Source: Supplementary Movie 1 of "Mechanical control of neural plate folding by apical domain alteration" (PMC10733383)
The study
The authors examine how the apical (outer) surfaces of epithelial cells change shape in Xenopus laevis embryos, using the neural plate, computer models of epithelia, and gastrula ectoderm in which contractility is raised experimentally.

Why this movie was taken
Gastrula ectoderm serves as a simpler tissue than the neural plate. RNA (1 ng) encoding GFP-Lmo7 was injected into two animal blastomeres on opposite sides of a 4-cell embryo. Lmo7 is a myosin II-interacting protein, used here to activate actomyosin contractility. The grey-level signal is GFP-Lmo7 fluorescence, so it marks cells that received the RNA. The live embryo is seen from the animal side, from stage 11, on a fluorescence stereomicroscope. Single panel, one image every 10 min, 21 frames; the printed clock (hours:minutes) runs from 00:00 to 03:20. No scale bar is shown, and the injection sites are not marked in the frames.

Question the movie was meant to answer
How do the shape, arrangement and position of GFP-Lmo7-expressing ectoderm cells behave over time, if they change at all?

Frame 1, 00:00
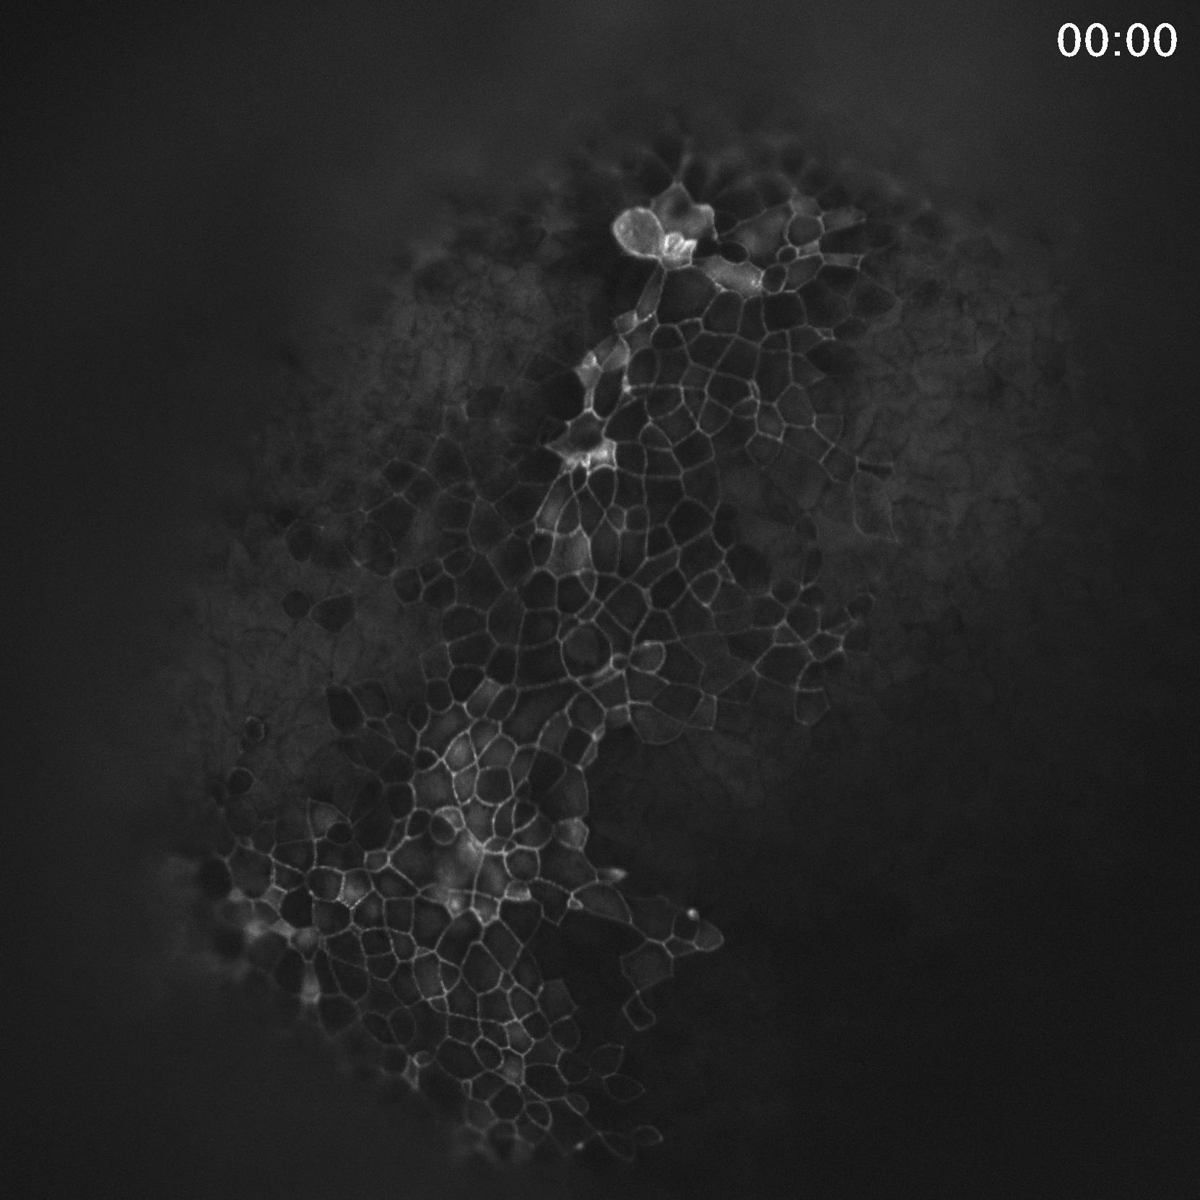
The outer ectoderm of the Xenopus gastrula is an epithelial sheet whose cells are sealed by apical junctions and underlaid by deeper cells. Actomyosin along these junctions pulls each cell's apical surface inward while adhesion passes the force to neighbours, so apical area depends on a cell's own contractility and on how strongly its neighbours pull back. At stage 11 this ectoderm normally spreads by epiboly and stays broad and flat rather than folding. Raising GFP-Lmo7, which binds myosin II, tests whether extra contractility is enough to make these cells constrict, and whether they do so together or compete.

The descendants of the injected blastomeres now form a mosaic, irregular band across the animal side, with unmarked ectoderm presumably continuing beyond its edges. GFP-Lmo7 is concentrated at cell borders, where it could act on junctional myosin. Its level varies, with stronger borders toward one end, a few cells very bright throughout, and fainter outlines between, probably reflecting unequal RNA inheritance. Most marked cells are still open polygons, but small, rounded apices already sit beside larger ones. That mixture could be early uneven constriction, or simply differences in division and lineage; one frame cannot separate them. The hazy signal flanking the band may come from deeper labelled cells or background.

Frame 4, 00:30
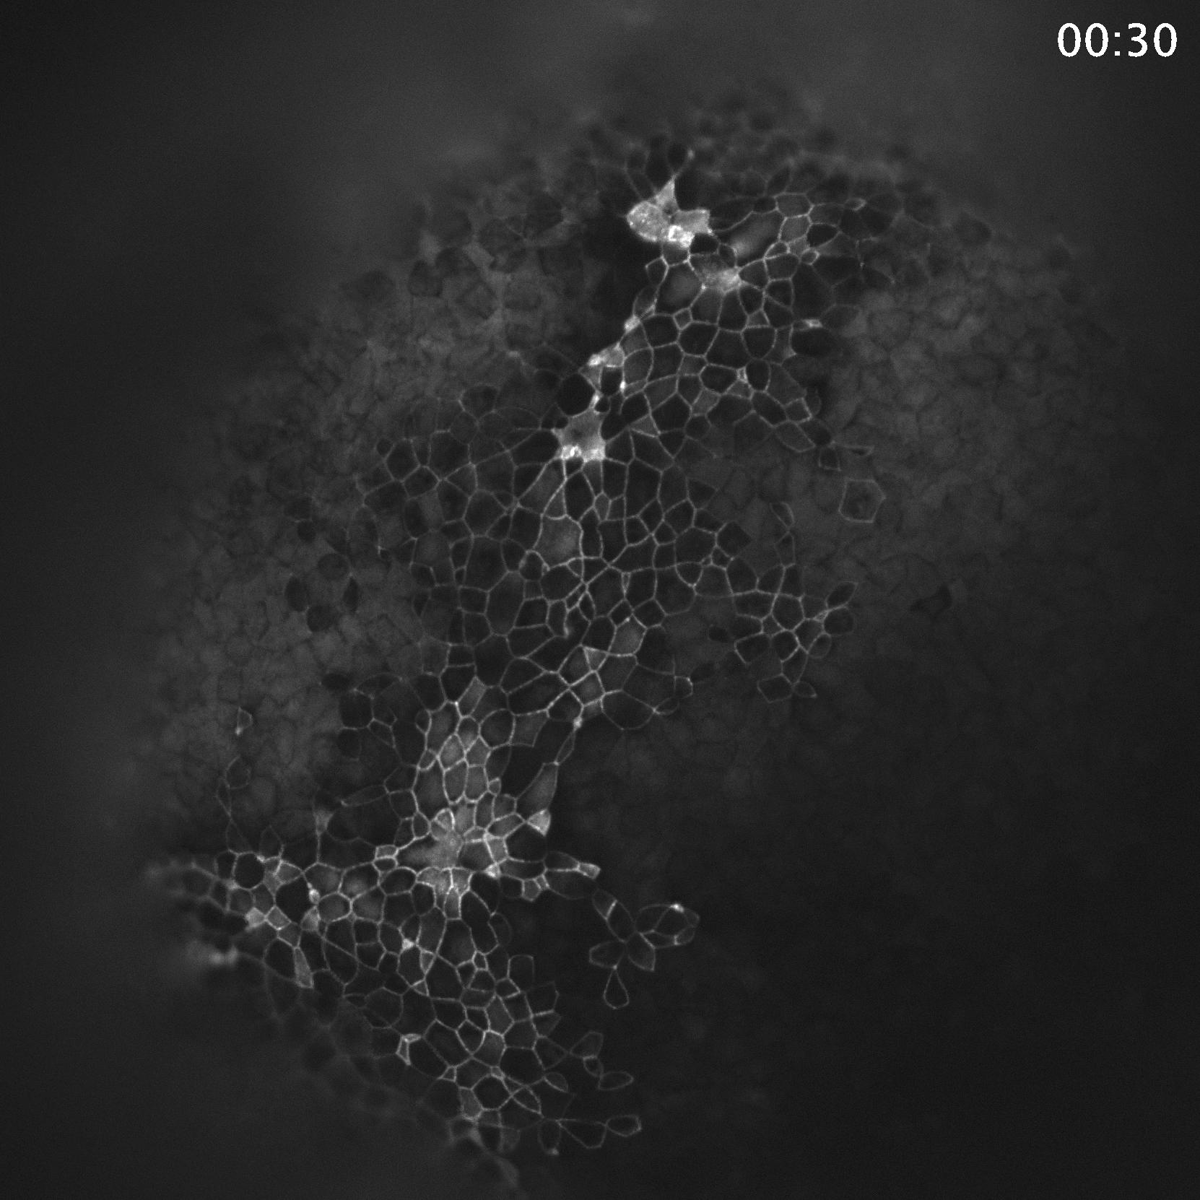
The GFP-Lmo7 ectoderm is beginning to contract, but unevenly. In the strongly expressing cluster near one end of the band, many apices become smaller and more tightly packed, the band's ragged margins draw inward, and the tissue as a whole loses roughly a fifth of its surface area in 30 minutes. Division alone would not shrink the patch, so this supports real contraction there; tissue in the middle of the band contracts much less, and the flanks do not shrink. GFP-Lmo7 outlines also sharpen, consistent with more protein at the junctions, though better focus could contribute. If Lmo7 is recruiting myosin II there, rising junctional tension would shrink apices and pull on attached neighbours; some marked cells at the margin are indeed stretched and narrow.

Division also reduces apical area. Several large cells are replaced by smaller polygons, and the outlying group beside the band now has more cells around a shared centre. Some rounded apices were therefore probably mitotic cells. The flanking haze now resolves into a cell mosaic, making out-of-focus background a less complete explanation.

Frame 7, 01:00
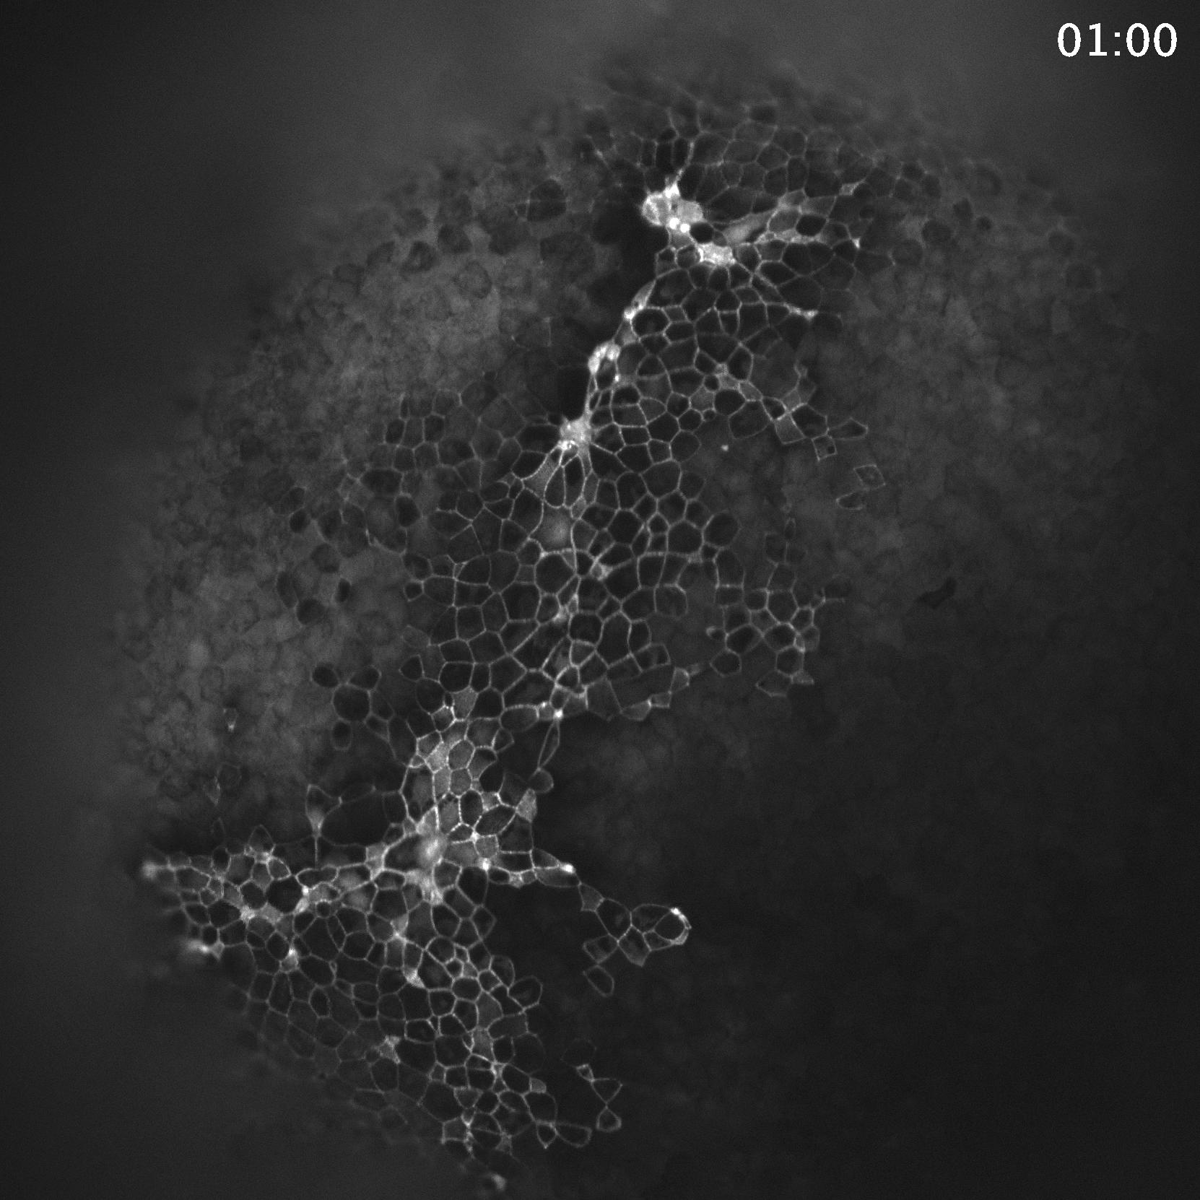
Individual GFP-Lmo7 cells are now constricting their apices, while many neighbours stay open or stretch. The clearest is a strongly expressing cell along the band's axis: its apex, already star-shaped at 00:30, loses well over half its area in 30 minutes beside a smaller, already compact bright apex at its lower edge. The cells attached to that side already converged on it and now become sharper wedges. Two other bright cells, one near each end of the band, also compact. Because the axial cell shrinks gradually without giving two visible daughters, constriction explains it better than division. Division still contributes elsewhere: an isolated marked cell at the flank is replaced by two smaller ones.

Probably Lmo7-activated myosin shortens the most contractile apices, and adherens junctions transmit the pull, deforming weaker neighbours. Brightening may reflect protein crowding into less area as well as recruitment. A chain of bright cells along one margin also narrows and straightens, as if under tension. The tissue around the strongly expressing cluster shrinks only a few percent further, so the contraction of this half hour is mainly in single cells rather than across the band.

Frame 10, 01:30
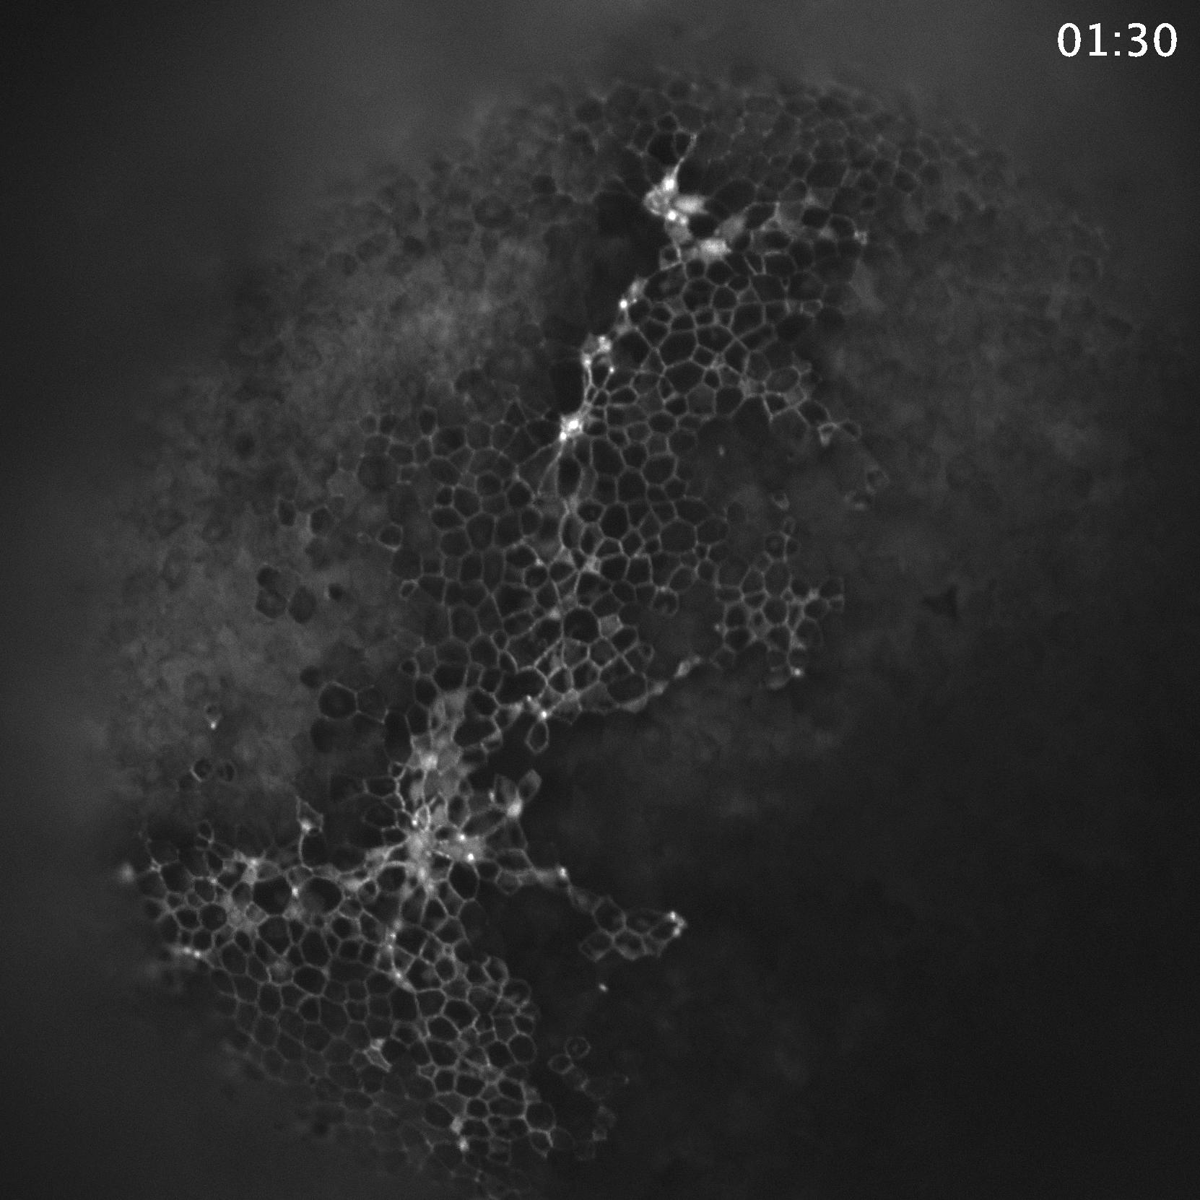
Constriction is becoming more extreme in separate cells rather than spreading evenly. The axial cell shrinks from a star to a compact GFP-Lmo7 spot, with the small neighbouring apex condensed to a second spot against it. A broad, strongly expressing cell nearby behaves differently: it pinches at the waist into two lobes by 01:20 and still occupies a broad, diffusely labelled patch at 01:30. Such a waist is most simply a division furrow, although neighbours squeezing between its ends could also make one. Between the two, an attached cell remains elongated and open, consistent with being stretched. The chain along the band's margin condenses toward small foci, and in the cluster near the opposite end apices crowd into a tighter hub.

Some outlying marked cells also shrink; one closes from an open polygon almost to a point within about 30 minutes. Because they are largely surrounded by unmarked ectoderm, constriction probably does not require a broad sheet of marked neighbours, although loss of that cell from the surface is possible.

Many apices remain open, probably because feedback favours cells already winning the tug-of-war. The whole field dims in one step at 01:10 and then brightens again, so this is an imaging change and not loss of junctional Lmo7; softer borders at 01:30 fit a focus change.

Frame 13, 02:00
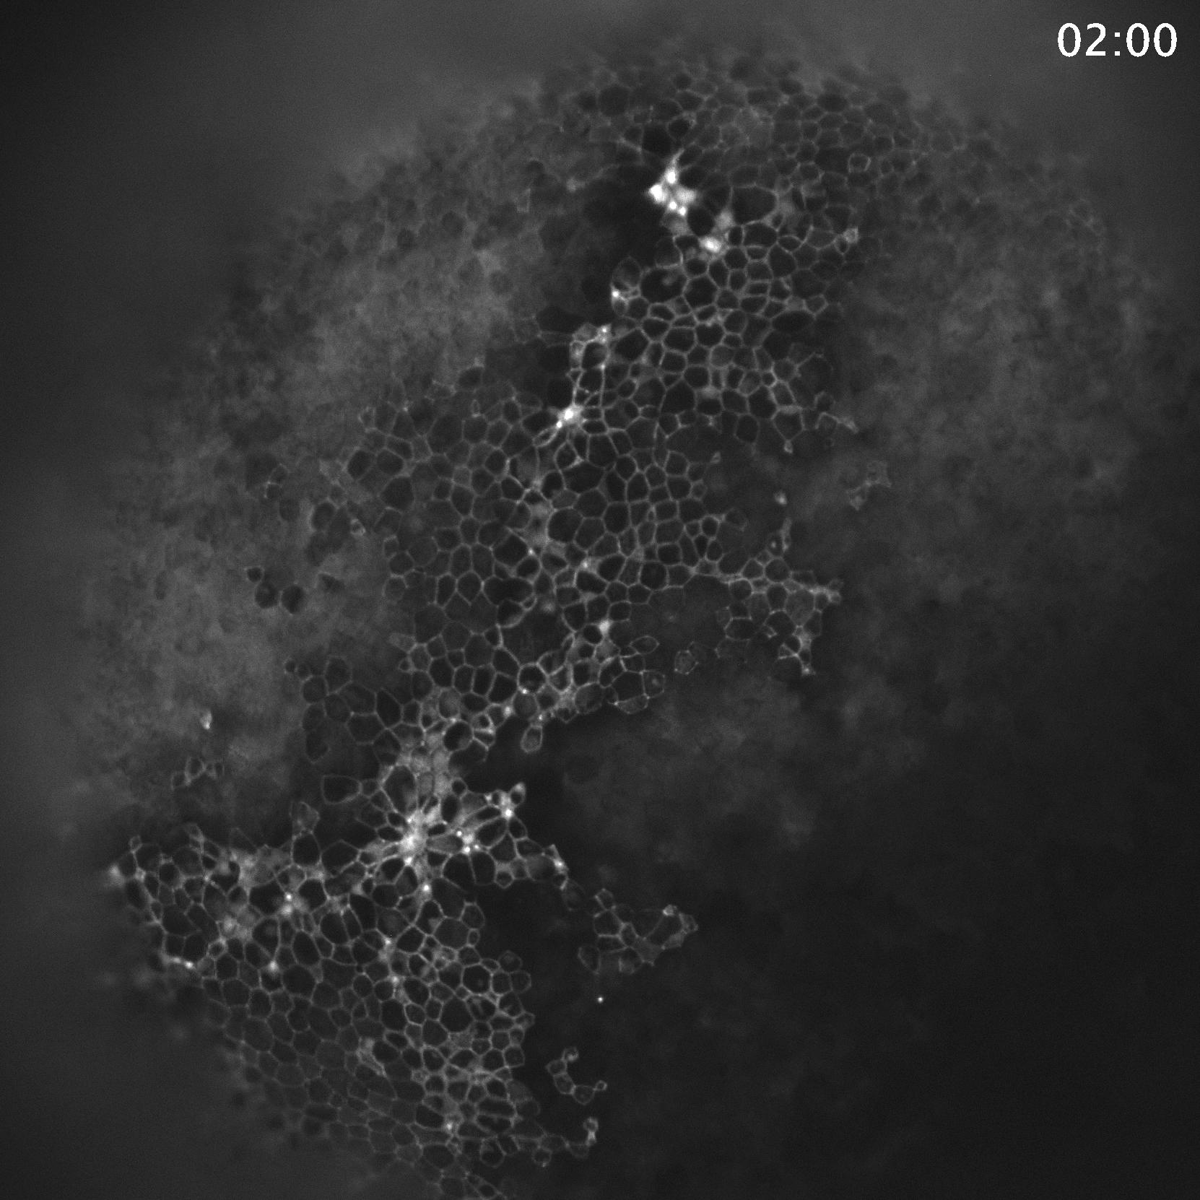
The most contractile cells are holding or deepening their constriction while cells around them open or stretch. In the strongly expressing hub, apices gather into a tight GFP-Lmo7 focus surrounded by radially elongated cells, with smaller foci beside it. This rosette suggests that junctions converging on the centre carry tension outward. The bright cluster at the opposite end also becomes more compact, and the axial focus persists.

Not every narrow shape lasts. Along one flank, the thin strand of marked cells reaching toward an outlying group gives way to broader polygons and a separate rounded cell. Part of the marginal chain also opens between its foci, so my earlier picture of that chain condensing as a whole was too simple. Probably some narrow cells were being passively pulled and re-expanded when tension shifted, although rearrangement could contribute. The nearly pointlike outlying cell remains, which argues against rapid loss but not slow removal. Smaller cells replacing large ones at the flank suggest that division continues.

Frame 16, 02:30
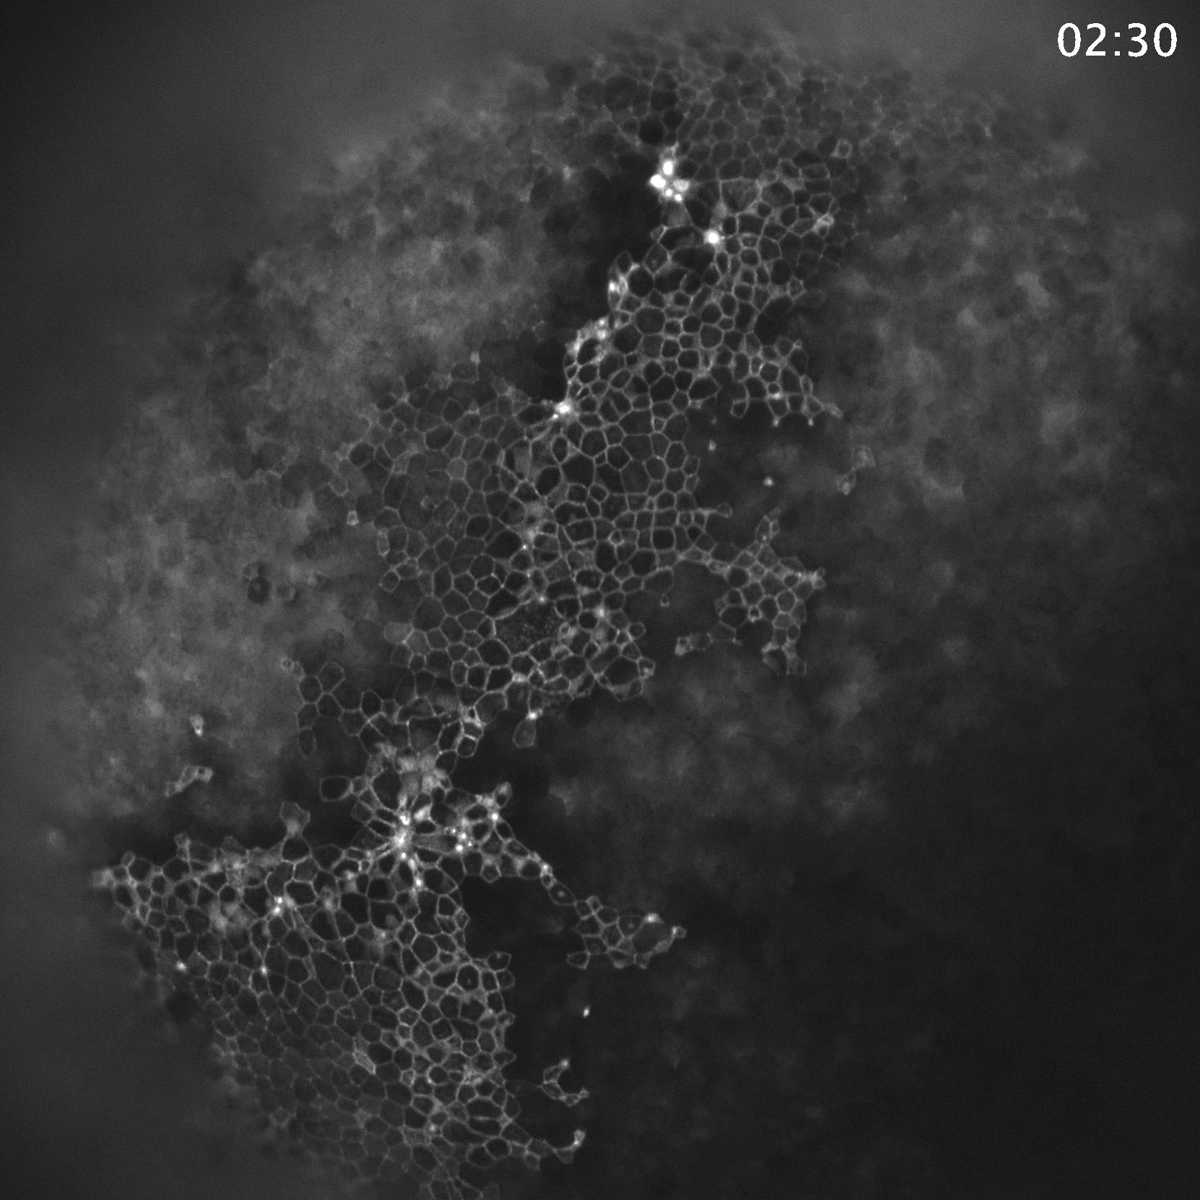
Constriction now looks stable where it is established, while new apices keep joining singly. The rosette persists and its elongated neighbours stay open, but its GFP-Lmo7 focus resolves into several bright points. That suggests closely packed apices constricting individually rather than one shared contraction, although focus may help separate them. The bright cluster at the opposite end keeps its compact group of foci, and a cell beside it tightens to a single round spot.

The most contractile cells probably hold high junctional tension, leaving weaker neighbours stretched. Near the middle of the band, one broad apex remains open with scattered GFP-Lmo7 puncta across it, as a losing cell might. At the flank, the separate rounded cell appears smaller and more angular, so its expansion did not last, though division could explain this. Some open cells in the marginal chain narrow again, so apical area still fluctuates outside the strongest foci. The pointlike outlying cell is still present, making rapid loss less likely.

